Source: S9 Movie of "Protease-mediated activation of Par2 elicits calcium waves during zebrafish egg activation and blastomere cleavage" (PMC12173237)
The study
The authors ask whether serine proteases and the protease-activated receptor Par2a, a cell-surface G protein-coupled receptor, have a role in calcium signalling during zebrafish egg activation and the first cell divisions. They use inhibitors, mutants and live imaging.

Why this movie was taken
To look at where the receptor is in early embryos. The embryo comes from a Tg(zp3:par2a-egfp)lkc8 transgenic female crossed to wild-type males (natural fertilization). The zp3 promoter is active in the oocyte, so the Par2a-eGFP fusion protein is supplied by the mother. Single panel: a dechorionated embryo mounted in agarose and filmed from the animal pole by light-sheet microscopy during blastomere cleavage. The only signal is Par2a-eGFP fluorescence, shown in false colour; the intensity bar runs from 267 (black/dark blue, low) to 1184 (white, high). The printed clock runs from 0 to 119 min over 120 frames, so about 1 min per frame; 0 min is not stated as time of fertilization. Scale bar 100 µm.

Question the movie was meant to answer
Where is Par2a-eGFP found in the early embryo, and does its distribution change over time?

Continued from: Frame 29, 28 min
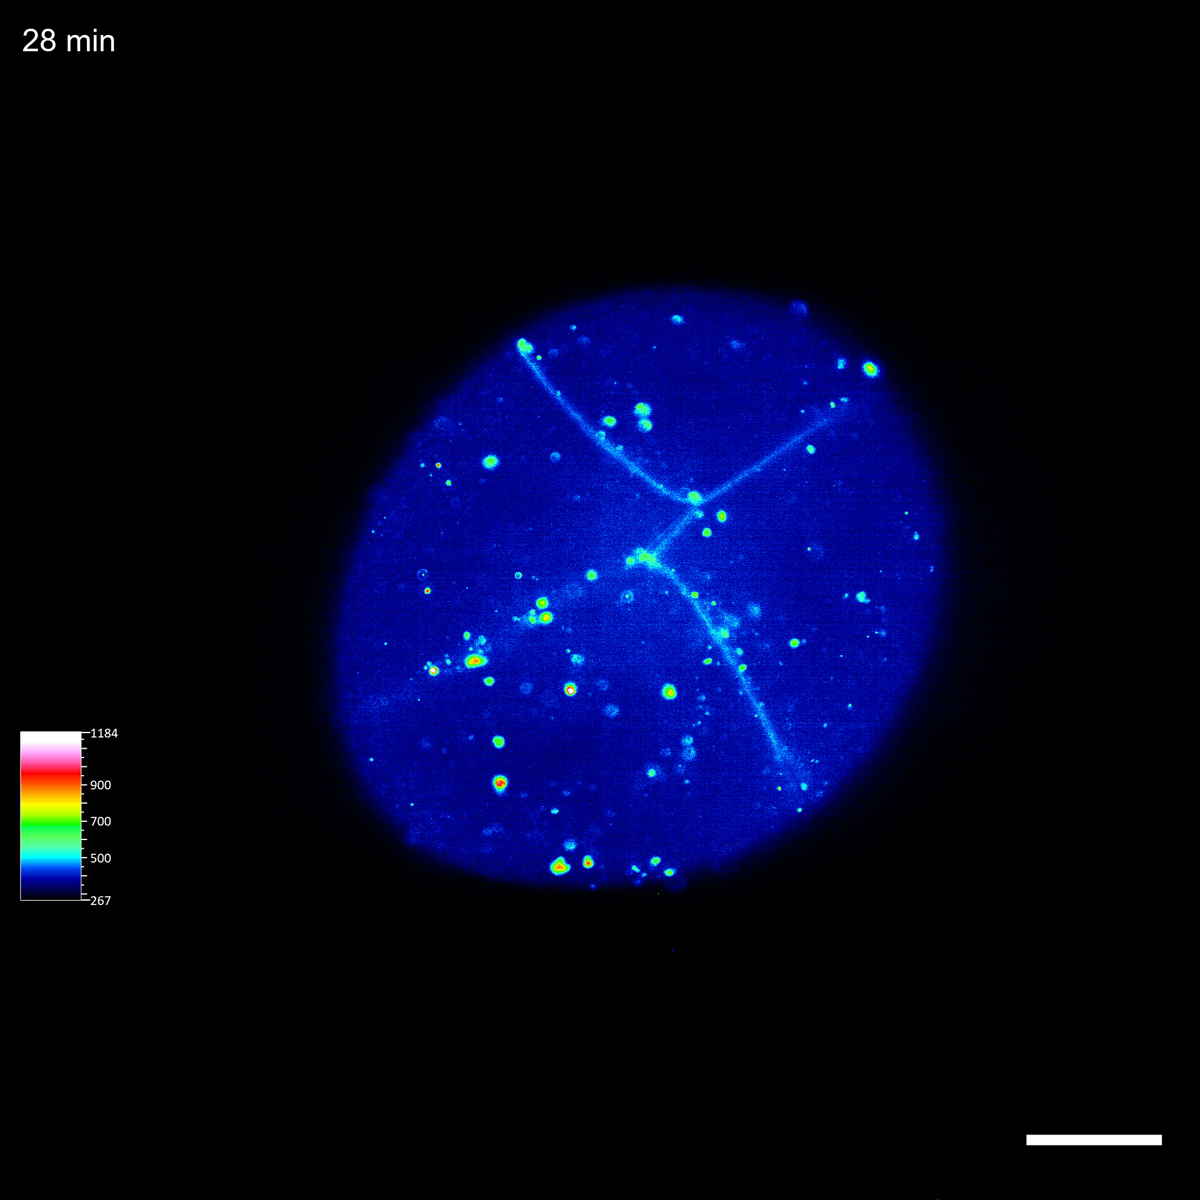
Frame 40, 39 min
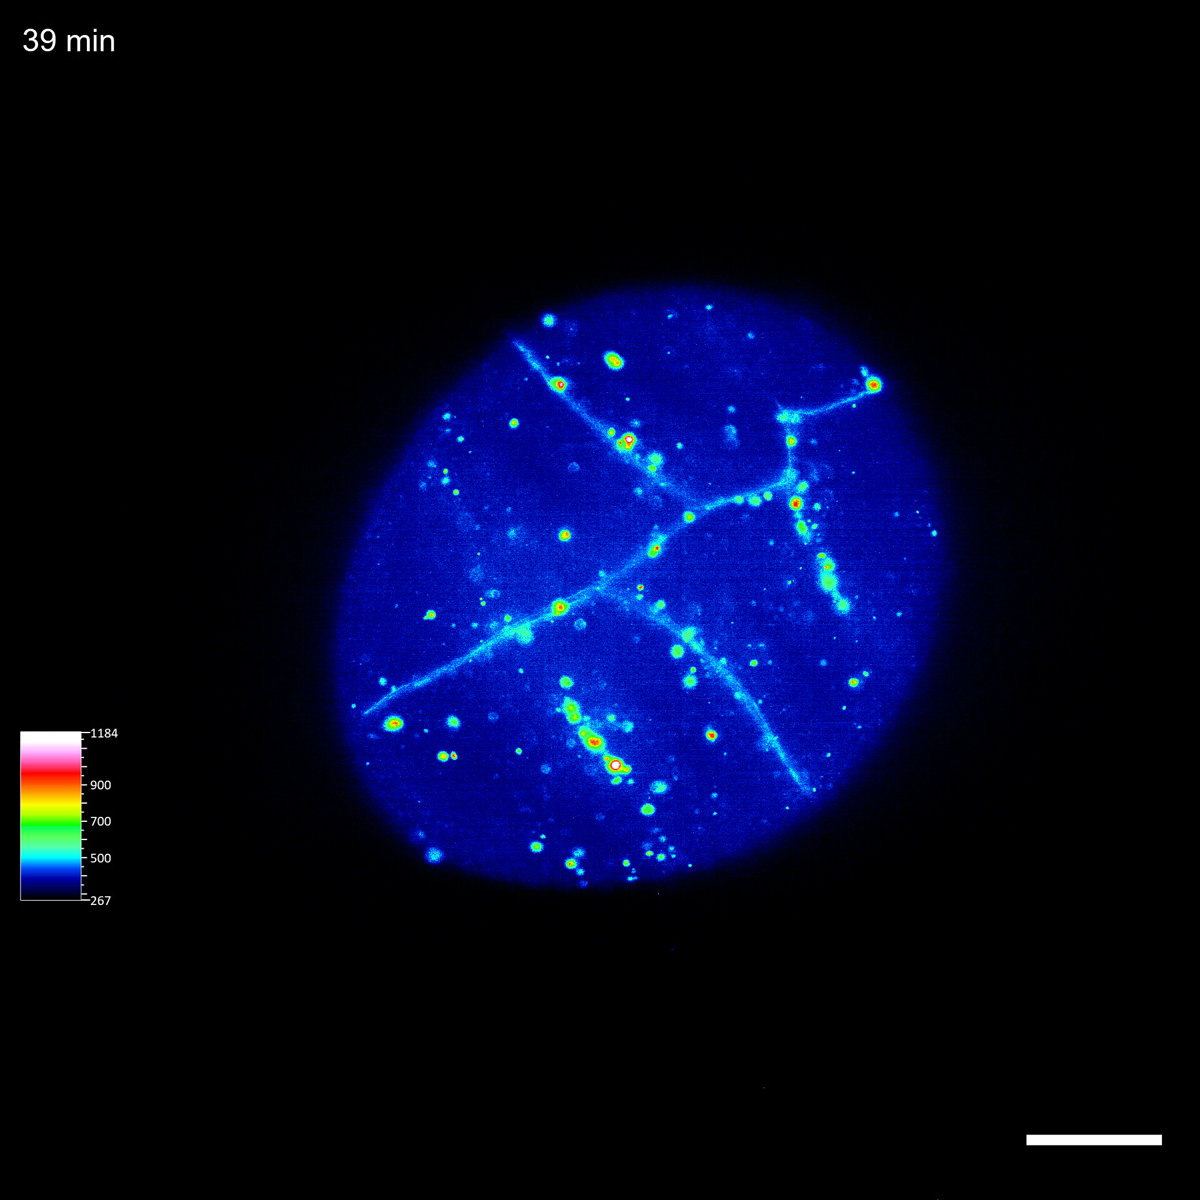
The four cells are starting their third division, with new planes roughly parallel to the first septum. From 34–35 min, bright bodies line up in rows inside two blastomeres, becoming denser and brighter by 39 min, while only small bodies and faint haze suggest a plane in another. No sharp Par2a-eGFP line marks these planes yet, so the bodies gather before a resolved septum. This repeated alignment makes my earlier reliance on passive flow too weak. In zebrafish, germ plasm particles reach new furrows at the tips of astral microtubules [PMC3630083], so asters may sweep or carry these bodies to the zone where they meet; fusion and receptor delivery remain unproven.

The second-division septum that was hazy at 28 min is a sharp line by 32 min. Its opposite counterpart kinks from about 36 min where one row meets it, probably pulled by new furrow tension, as the first septum was. The short central contact between diagonal cells lengthens from about 55 to 90 µm, stabilizing their packing. The outer surface still shows no strong receptor rim.

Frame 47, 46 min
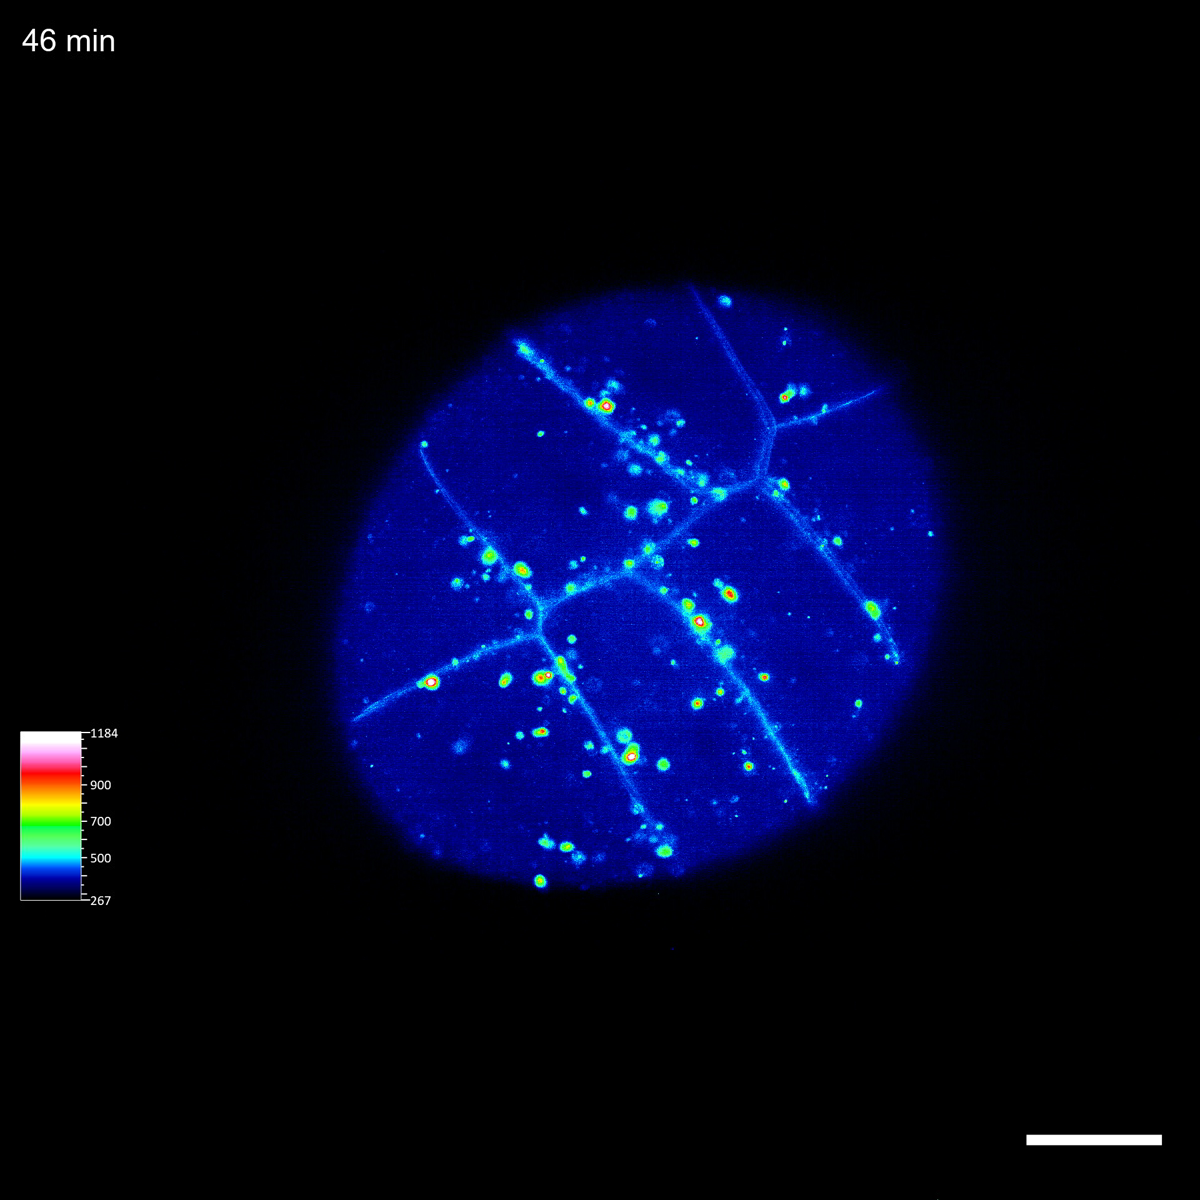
The third division finishes here, giving eight cells in a roughly two-by-four array. Par2a-eGFP septa form unevenly: one grows outward from an older septum at 40 min and nearly reaches the margin by 41 min, its sister across that septum sharpens over 42–44 min, and in the opposite pair one line shows by 43 min and the other by 45 min. Neighbouring cells thus differ by a few minutes, probably from small timing or depth differences.

The aligned bodies thin out as the septa appear, but two septa form without a dense row first. Large bodies therefore seem dispensable for boundary labelling, which weakens a delivery role; smaller vesicles could still contribute. One newer boundary now appears as two close lines, supporting labelled membranes on both cells.

Bodies crowd with haze at the other second-division septum over 40–43 min, as it kinks, then scatter by 46 min. Furrow tension and cytoplasmic flow would explain both. The outer surface still lacks a strong receptor rim.

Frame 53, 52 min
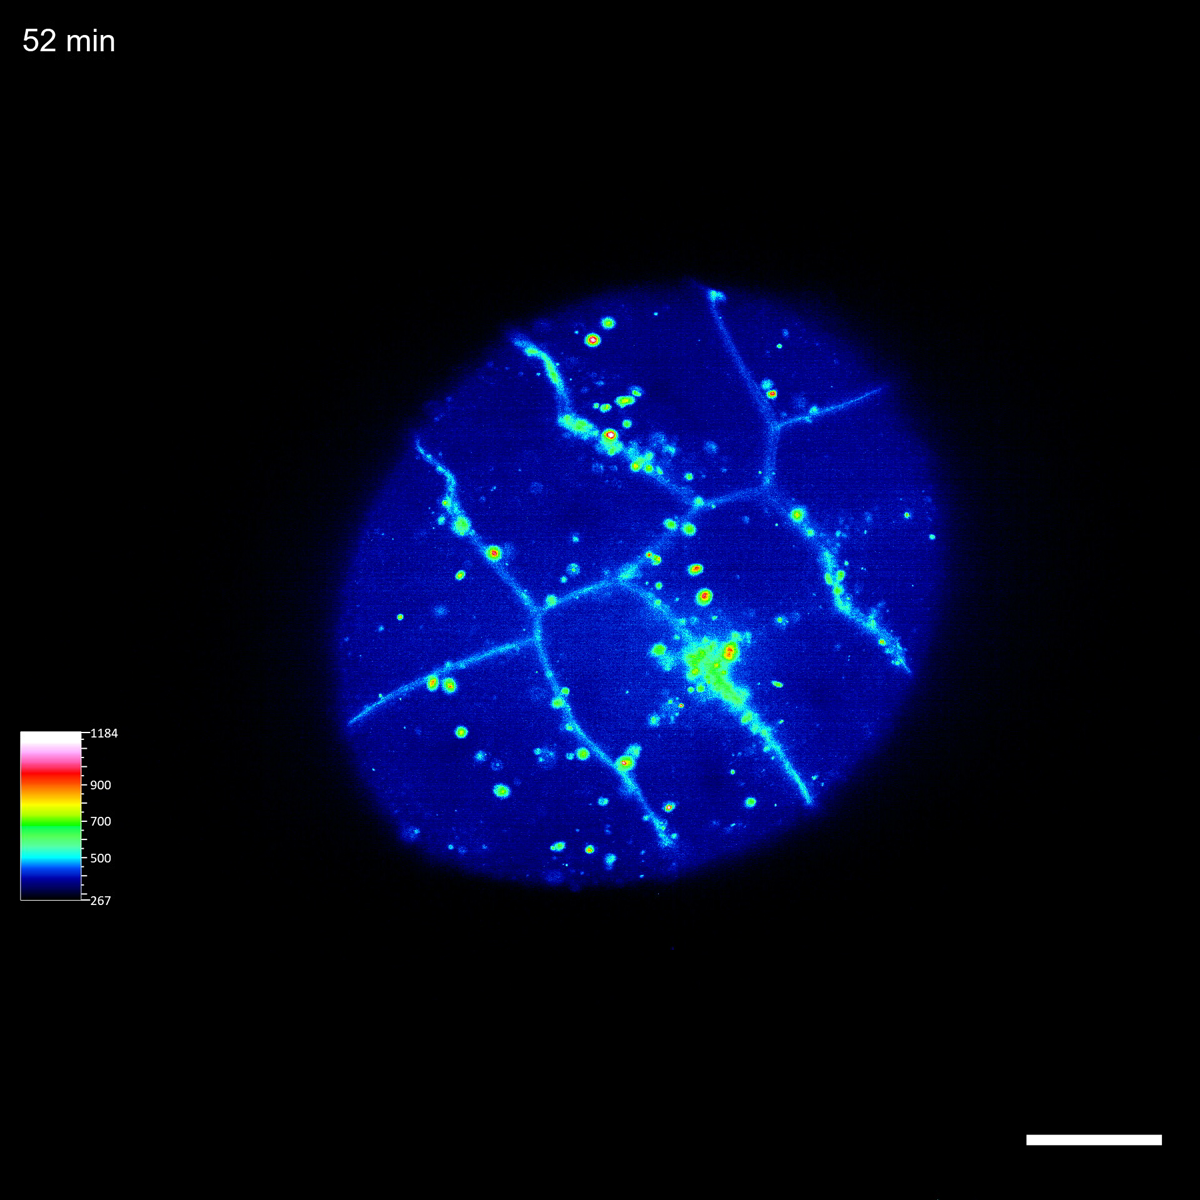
The eight cells are probably entering their fourth division, because older boundaries are being deformed before any new septum is resolved. One arm of the first septum stays nearly straight to 49 min, kinks from 50 min and is stepped by 52 min, while several third-division septa bend along with it. New furrows probably pull on these contacts at offset points, as in earlier rounds; the second-division septa change less.

Bodies gather at the middle of the first septum's other arm from 47–48 min, and by 52 min they form a granular, hazy patch roughly 50 µm across. That arm stays fairly straight, so tension-driven bending does not explain this gathering. Microtubule-based vesicle transport toward a coming cleavage plane could draw bodies in. Bright-body signal in the whole section also rises by about 40% from 47 to 52 min, so some have probably risen from another depth rather than only moving sideways.

Par2a-eGFP also strengthens along parts of the kinked arm. Receptor addition is possible, but folding, tilt or adjoining vesicles would look similar, and the outer surface remains without a strong rim.

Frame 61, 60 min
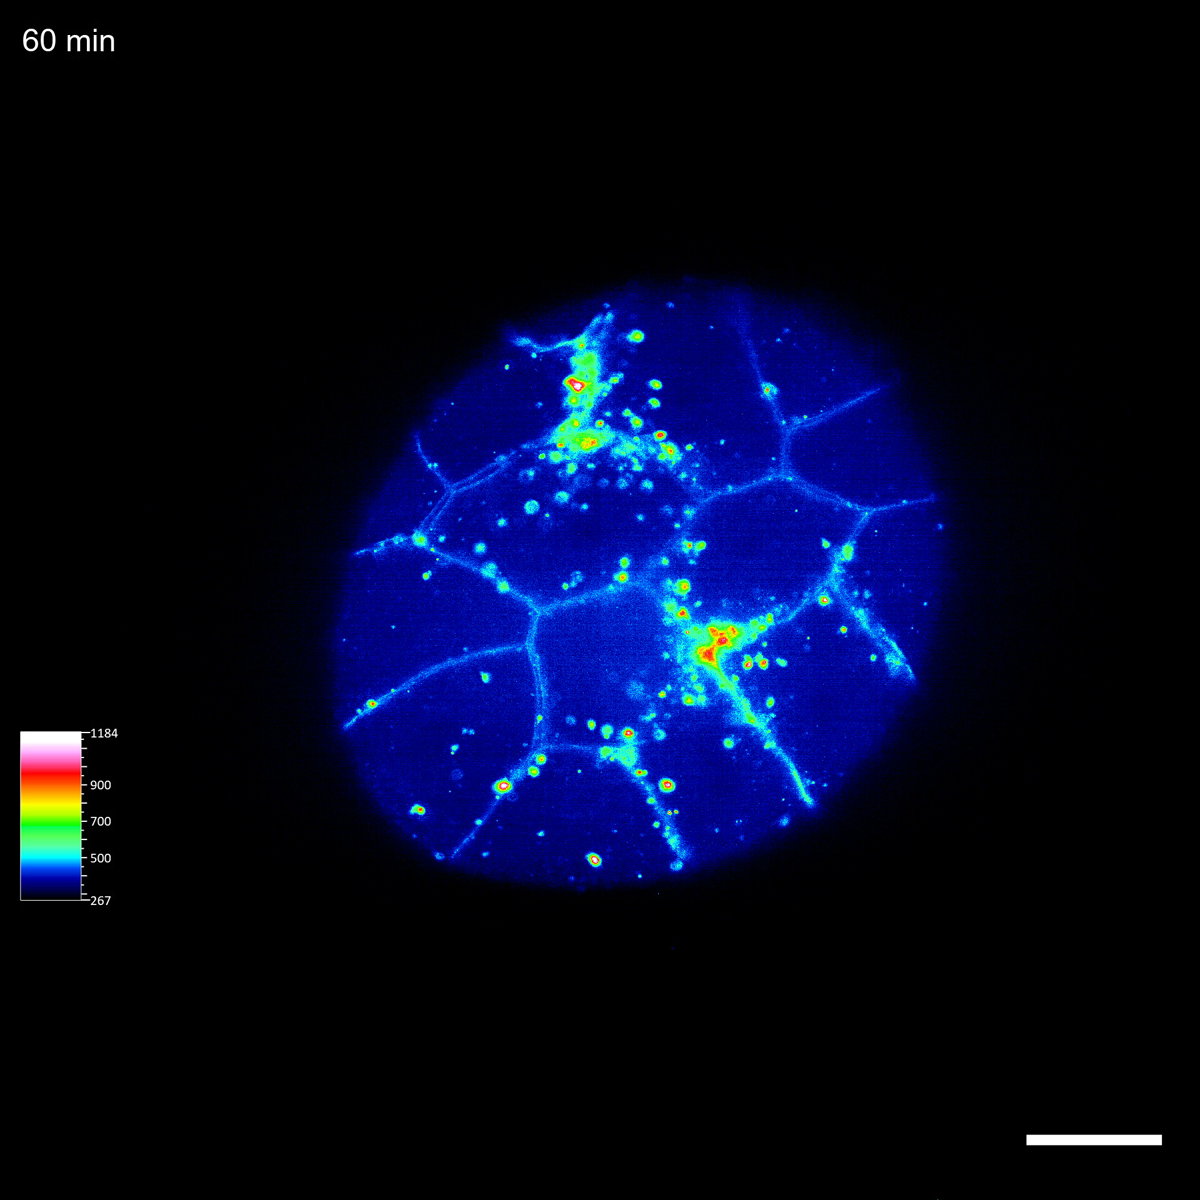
The fourth division completes across most of the embryo, carrying it from eight toward sixteen cells. New Par2a-eGFP boundaries run outward from kinked septa to the margin by 55 min on two sides and by 59–60 min on the others, while inner planes at 59–60 min close off the first two cells with no free edge. About fourteen cells are outlined; the remaining two probably lack a resolved inner septum.

The patch on the straight arm of the first septum brightens to about 57 min, then becomes three-armed by 60 min as a new septum joins there. The opposite arm bends sharply by 54 min, fills with bodies and also gains a new junction. My earlier separation of this gathering from furrow placement was therefore too strong. Converging microtubules may concentrate vesicles, but bright-body signal in the whole section nearly doubles from 52 to 57 min, so many must also enter from another depth. Several junctions form with few bodies, and membrane fusion is not visible.

Some septa now split into two close lines, showing receptor on both neighbouring membranes as contact loosens or tilts. The outer surface still lacks a strong rim.

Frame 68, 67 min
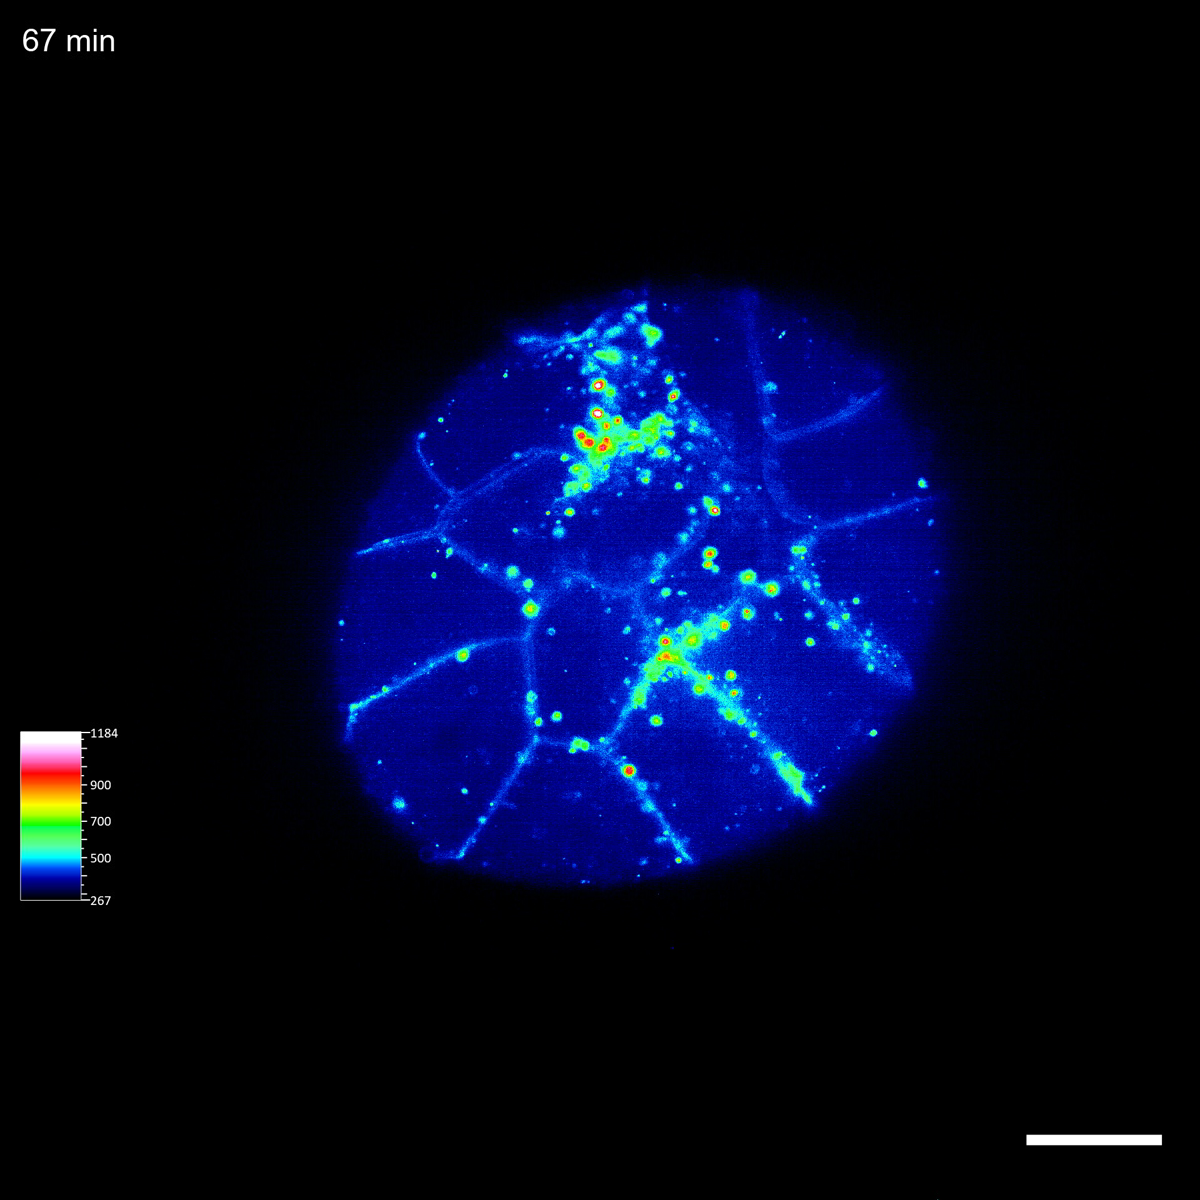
The fourth division is finishing, and the embryo is probably starting its fifth. The body-filled zone between the three-armed junction and a neighbouring margin cell's septum aligns at 62 min and becomes a continuous Par2a-eGFP boundary by 64 min, closing off an inner cell. Here bodies precede the septum, which supports an association with furrow placement, although fusion is still not visible.

By 66–67 min the short central septum is wavy, the enclosed cell beside it has narrowed, and a sharp contact on the other side bends and partly blurs. The roughly 15-minute rhythm suggests pull from fifth-round furrows, though no new septum is resolved; the blurred contact has probably tilted or left the section.

The three-armed cluster loses brightness after 60 min as bodies spread along its arms, while the other cluster extends into an inner cell, peaks near 64 min, then loosens. Microtubule reorganization or flow could redistribute the bodies; dimming alone does not show receptor loss. The outer surface still lacks a strong rim.

